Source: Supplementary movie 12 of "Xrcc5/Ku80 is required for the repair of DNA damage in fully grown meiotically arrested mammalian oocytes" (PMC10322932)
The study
The authors use mice in which Xrcc5, the gene encoding the DNA end-joining protein Ku80, is deleted only in oocytes (Xrcc5-cKO). They treat fully grown oocytes, held in meiotic arrest, with etoposide, a drug that causes DNA double-strand breaks, and ask what Ku80 does in the response.

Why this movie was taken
It belongs to a series comparing wild-type and Xrcc5-cKO oocytes after different etoposide doses. This one shows Xrcc5-cKO oocytes given the highest dose, 100 µg/ml for 3 h, while kept arrested with IBMX, then washed and released from arrest to mature in culture. The companion movie shows wild-type oocytes given the same dose. It is a single bright-field view of a group of isolated oocytes stripped of their surrounding cells; no fluorescent marker is stated for this movie. Images were taken every 5 min. No clock or scale bar is visible in the first and last frames, and many frames in the file are repeats.

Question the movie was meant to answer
How do oocytes lacking Ku80 look and behave over time after release from arrest following this treatment?

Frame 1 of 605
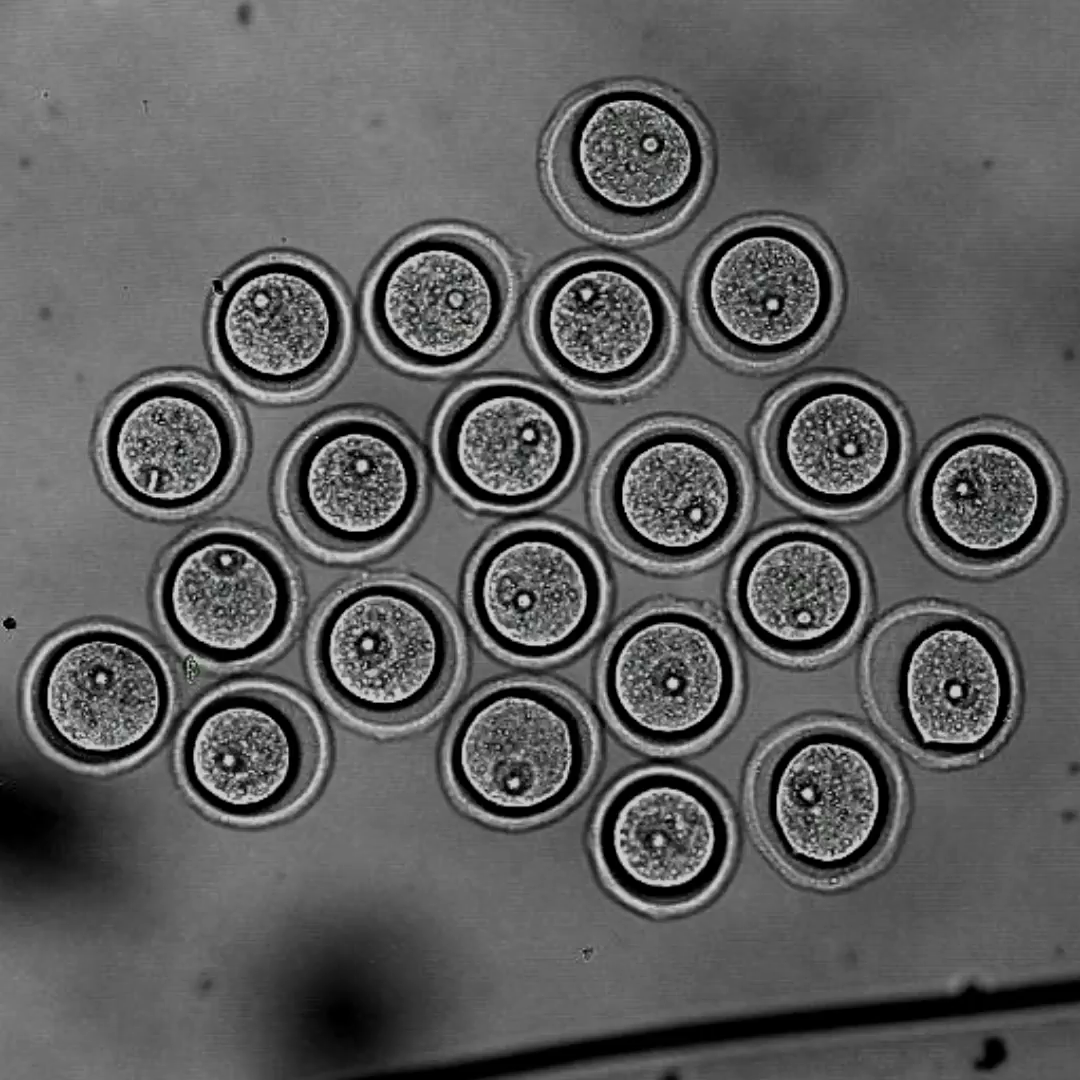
These are fully grown mouse oocytes in prophase I arrest, each about to decide whether to enter meiosis with broken DNA. Nearly all of the roughly twenty cells still show a germinal vesicle, the large oocyte nucleus, marked by its compact, refractile nucleolus, so nuclear envelope breakdown has not yet happened in them. Each oocyte sits inside its zona pellucida, its cytoplasm is evenly granular, and no polar body is evident. A few oocytes are slightly flattened or sit off-centre in a wide perivitelline space, but none looks fragmented or collapsed.

In normal oocytes, high cAMP keeps CDK1 inactive; IBMX maintains this by blocking phosphodiesterase. After washout, cAMP falls, CDK1–cyclin B activates, and the germinal vesicle usually breaks down within a couple of hours. A spindle then assembles and moves to the cortex, and a first polar body is extruded many hours later.

Etoposide traps topoisomerase II on cut DNA, and Ku80 normally helps bind and rejoin such ends. The movie therefore asks whether oocytes lacking Ku80 stay arrested, mature or die. Intact morphology now says only that the heavy dose has caused no gross early damage; bright-field cannot show the breaks themselves.

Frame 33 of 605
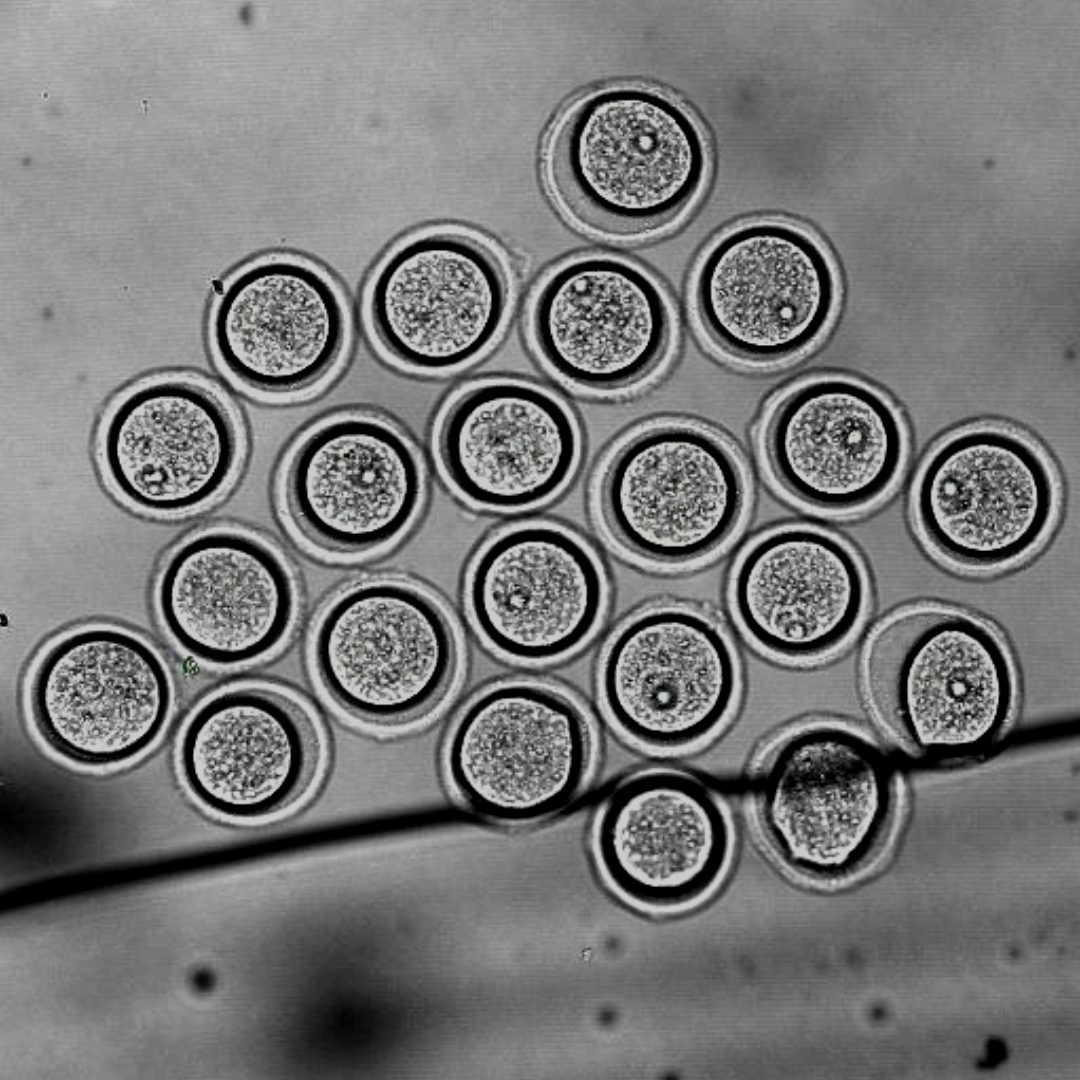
About half of these oocytes have resumed meiosis: around ten of the 22 have lost the nucleolus and nuclear outline from an otherwise intact, granular cytoplasm, as expected when the germinal vesicle breaks down. Entry is staggered: some cells lose the nucleus early in the interval, others only near its end, while about half still keep a nucleolus. In those that have entered, CDK1–cyclin B has probably passed its activation threshold as cAMP falls, driving lamina disassembly and chromosome condensation.

So neither heavy etoposide exposure nor Ku80 loss imposes a uniform block on entry. In other work, mouse oocytes damaged by etoposide break down their nuclear envelope at normal rates and times, because the G2/M damage checkpoint is weak [PMC4659839]. The laggards may be held by residual checkpoint activity or may simply be slower.

No polar body or fragmentation is evident. The oocyte beside the lowest one has become angular just as a dark boundary, probably the medium's edge, swept over it. Its corners lie outside the dark band, so the cell itself has changed shape, though the band makes its nucleus hard to score.

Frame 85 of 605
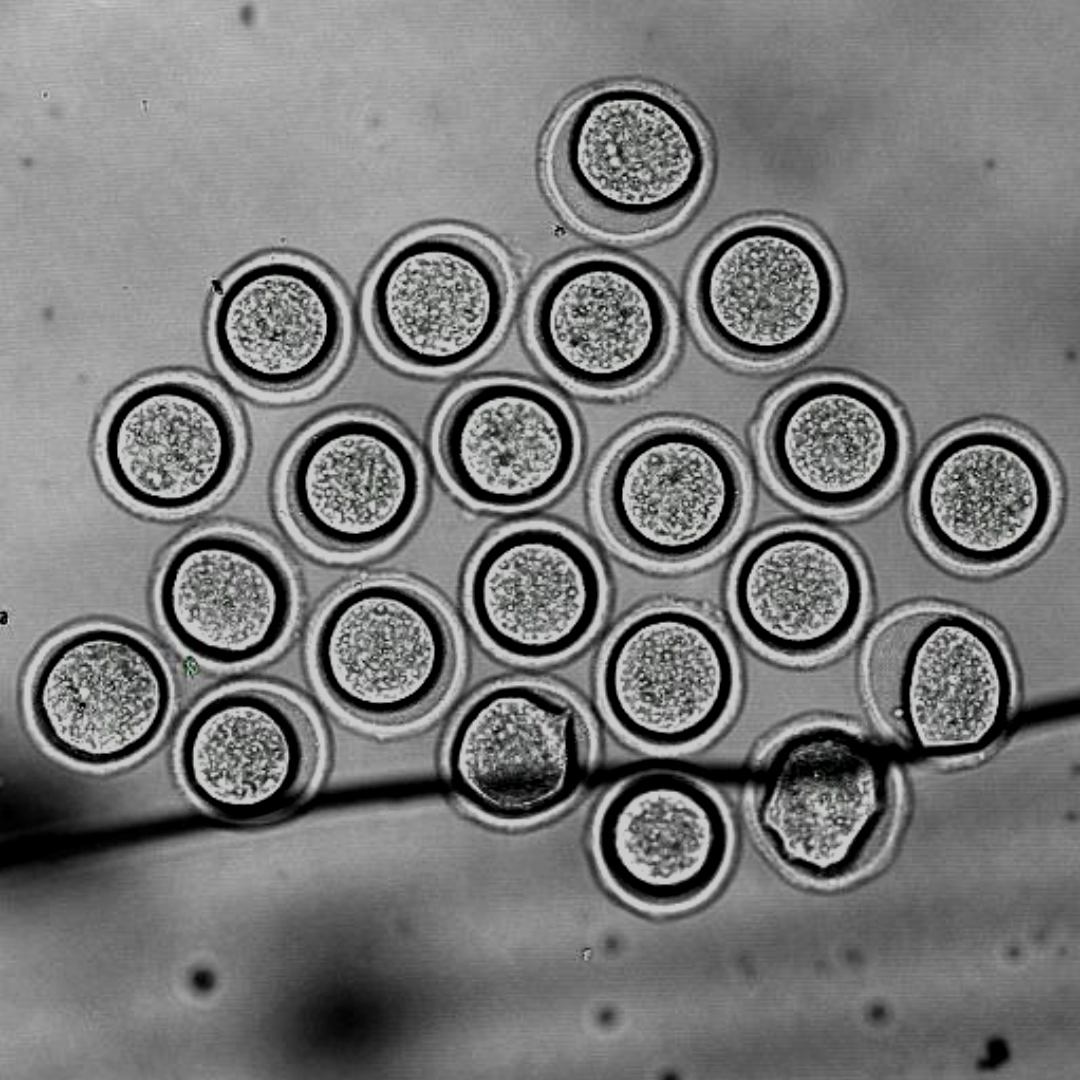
The remaining oocytes have now resumed meiosis. All eleven that clearly kept a nucleolus have lost it, leaving uniformly granular cytoplasm, although the angular oocyte at the medium's edge still cannot be scored. Several nuclei broke down early in the interval, with the last two clear ones disappearing toward its end. The laggards were therefore delayed, not stably arrested: even at this dose, any damage signal in these Ku80-deficient cells is too weak or brief to hold CDK1 off. Ordinary variation in cAMP decline or cyclin B accumulation could explain the spread equally well.

The pace needs care. Only nine distinct images cover the movie so far, nominally 40 min at one per 5 min. Untreated oocytes of both genotypes in this series take about an hour for most nuclei to break down. Either entry here is unusually fast, or the images are really further apart, perhaps about 15 min.

No first polar body is evident. The oocytes are probably in prometaphase I, condensing chromosomes and assembling spindles, neither visible in bright-field.

Two oocytes at the medium's edge are angular, one with a newly pointed corner. Their position favours mechanical deformation, and untreated oocytes in this series also turn angular after nuclear breakdown, so the shape need not mean damage-induced death.

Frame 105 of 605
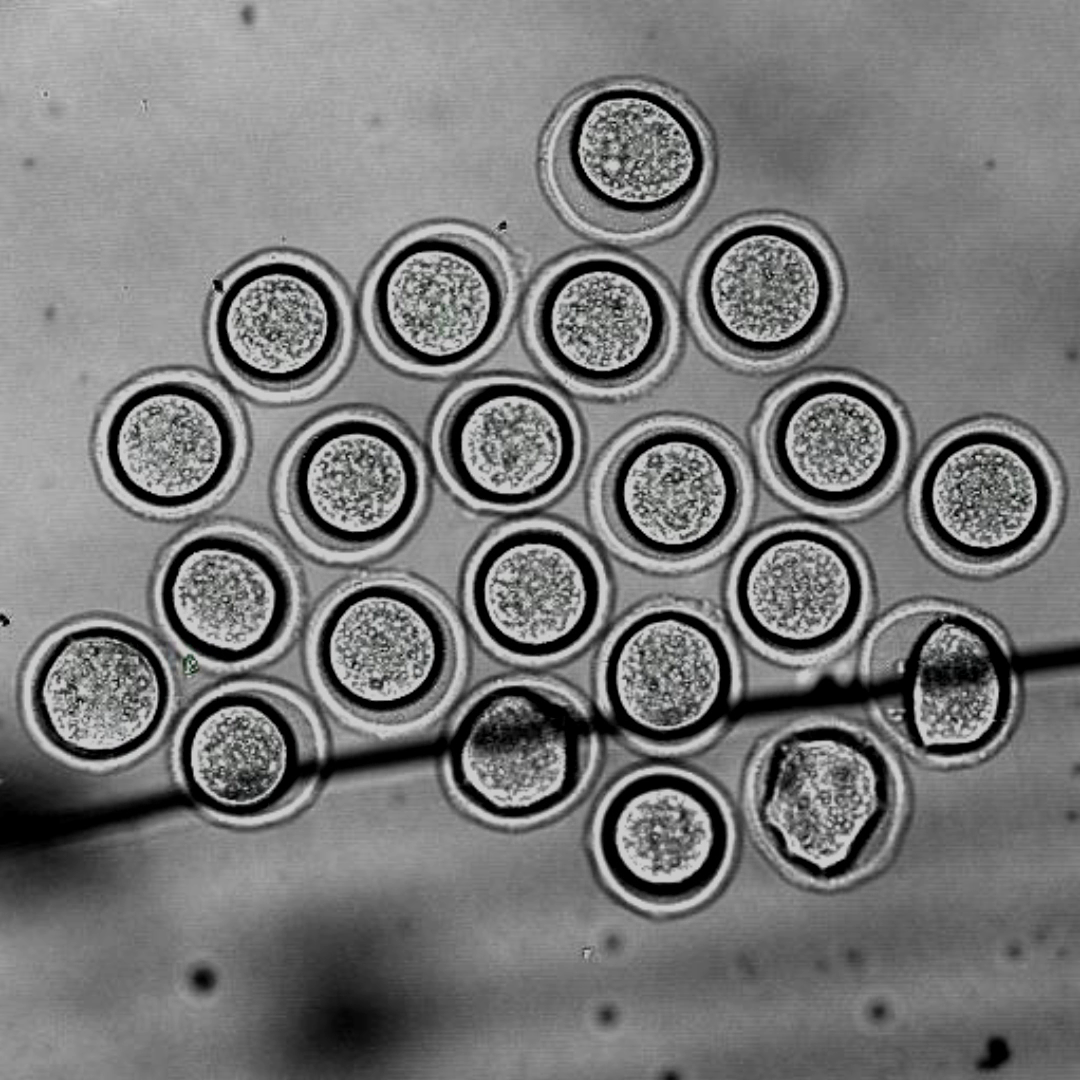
Most oocytes remain in the outwardly quiet stretch between nuclear breakdown and first division: they stay round and granular, no nucleus has re-formed, and no polar body is evident. They are probably still building the meiosis I spindle and attaching chromosomes. In other mouse-oocyte work, DNA damage can engage the spindle assembly checkpoint and block anaphase [PMC4659839], but it is too early to distinguish such an arrest from normal prometaphase.

The most angular oocyte is now clear of the medium's edge and keeps its corners and mottled cytoplasm. I see no definite nucleolus in it, though the mottling makes scoring unsafe. The other pointed oocyte has drawn in its sharp corner as the edge moved across it, leaving a flattened side, so that deformation was at least partly reversible. The oocyte at the far margin keeps the flat base it had from the start and now has one or two tiny vesicles beside it, while the lowest oocyte and the one above it stay round. Mechanical stress at the edge therefore does not explain every shape. Cortical injury from handling, drying or drug toxicity is plausible, but nothing is progressively fragmenting.

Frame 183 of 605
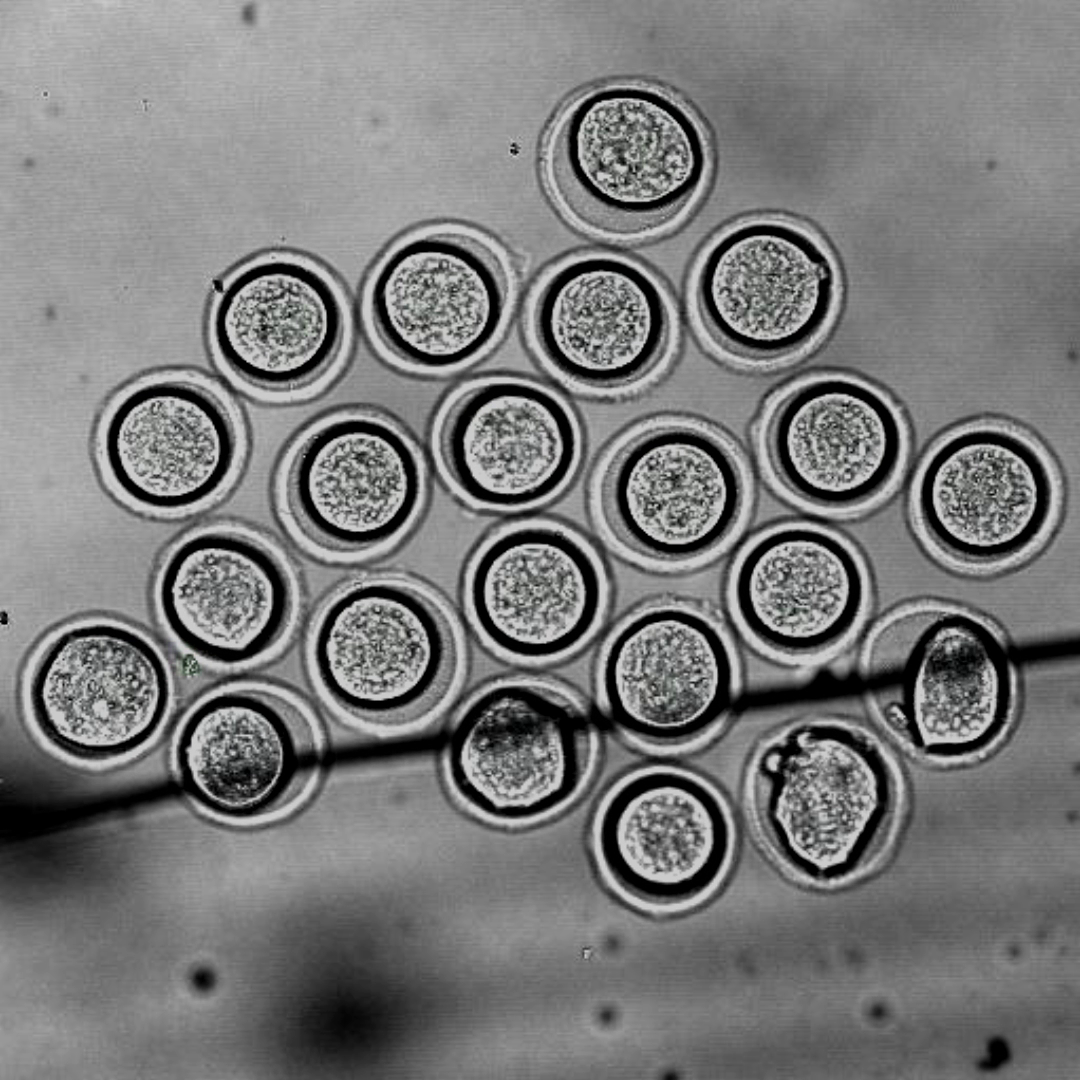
Most oocytes are still in meiosis I, round and granular with no convincing polar body, so anaphase has probably not begun. The exception to watch is one oocyte near the top of the group, which has formed a small, persistent bump on its cortex. This could be an early polar body, but it is far smaller than a normal one and could equally be a bleb.

The two misshapen oocytes have changed most. The angular one has lost some of its sharp corners and, late in the interval, pushed out a cluster of small vesicles on one side. Its neighbour at the medium's edge has become more ovoid, with vesicle-like material beside it in the perivitelline space. Such blebs form where membrane detaches from weakened cortical actin and cytoplasmic pressure pushes it outward. My view that the angular cell was not progressively fragmenting no longer holds. Because blebbing is confined to cells already deformed, prior cortical injury is likelier than a uniform response to DNA damage, though drug toxicity could contribute.

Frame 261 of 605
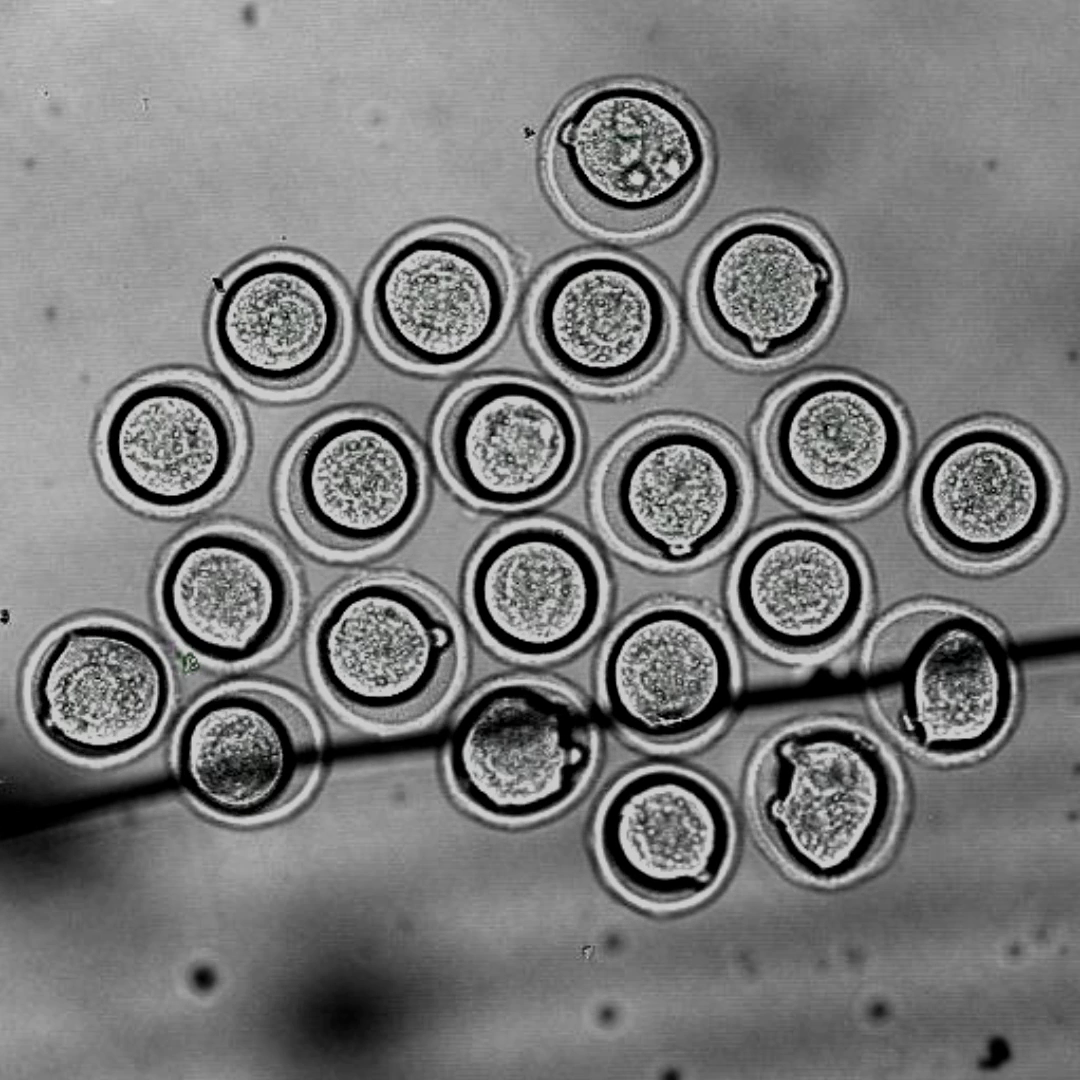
Membrane blebbing has now spread to oocytes that had been round and intact, so the cortex is failing in a growing share of the group. About six such cells have pushed out small protrusions, appearing one after another, mostly in the second half of the interval. A normal first polar body is single and much larger. These buds are tiny, and the oocyte near the top that already had one bump has formed a second elsewhere on its surface, which favours blebs over polar bodies. An abortive anaphase could still explain some single buds.

The uppermost oocyte also gains large, clear vacuoles, a sign of wider cytoplasmic stress, while the angular cell becomes deeply indented where its blebs formed. About half the group remains round, with no normal polar body.

My earlier argument for prior local injury, based on blebbing confined to deformed cells, no longer holds. Delayed toxicity or early death, perhaps triggered by unrepaired breaks, is now likelier, but without the wild-type comparison Ku80 loss cannot be blamed.

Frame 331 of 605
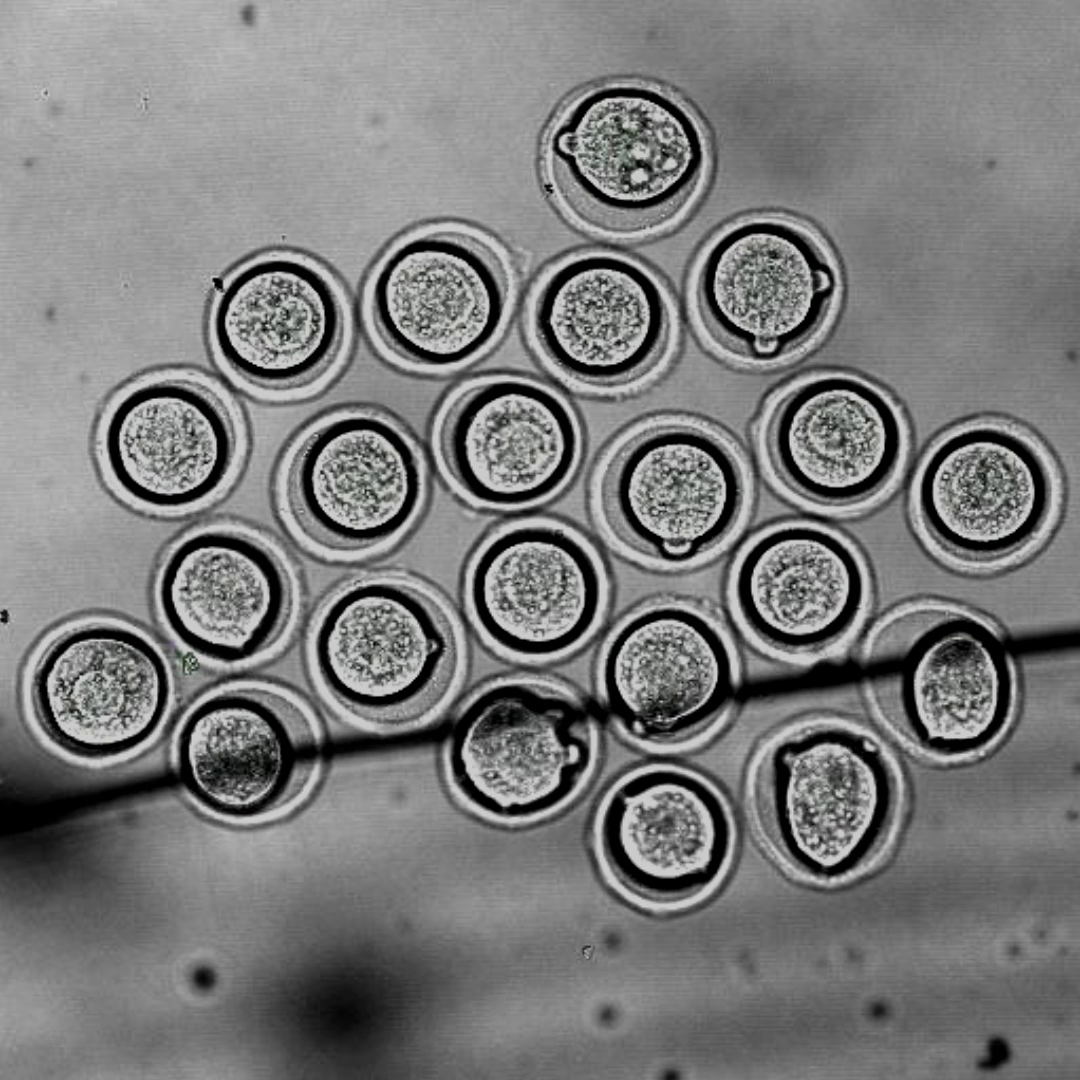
Several damaged oocytes are now pulling their protrusions back in and regaining smoother outlines, so the cortex in these cells still works. The angular oocyte shows this best: its deep indentation fills out over the first half of the interval and it settles into a smooth teardrop, leaving small vesicles at its blunt end. A prominent bud on another oocyte shrinks to a nub only near the end, and the angular cell at the group's far margin loses the vesicles beside it and becomes rounder. Actin re-forming beneath the membrane and myosin contracting it would explain this and would require ATP. My earlier reading of a failing cortex and early death was therefore too strong.

The pace does not match classic blebs, which retract within one or two minutes [PMC4632591]. These buds persist through many images, so they are better seen as long-lived protrusions that shrink slowly.

Recovery is uneven. One oocyte on the medium's edge forms a new, persistent bud, its neighbour remains heavily blebbed, and the uppermost cell keeps its vacuoles. The double-budded oocyte barely changes.

No normal polar body appears. Repeated frames obscure elapsed time, so this may be meiosis I arrest or simply a division not yet due.

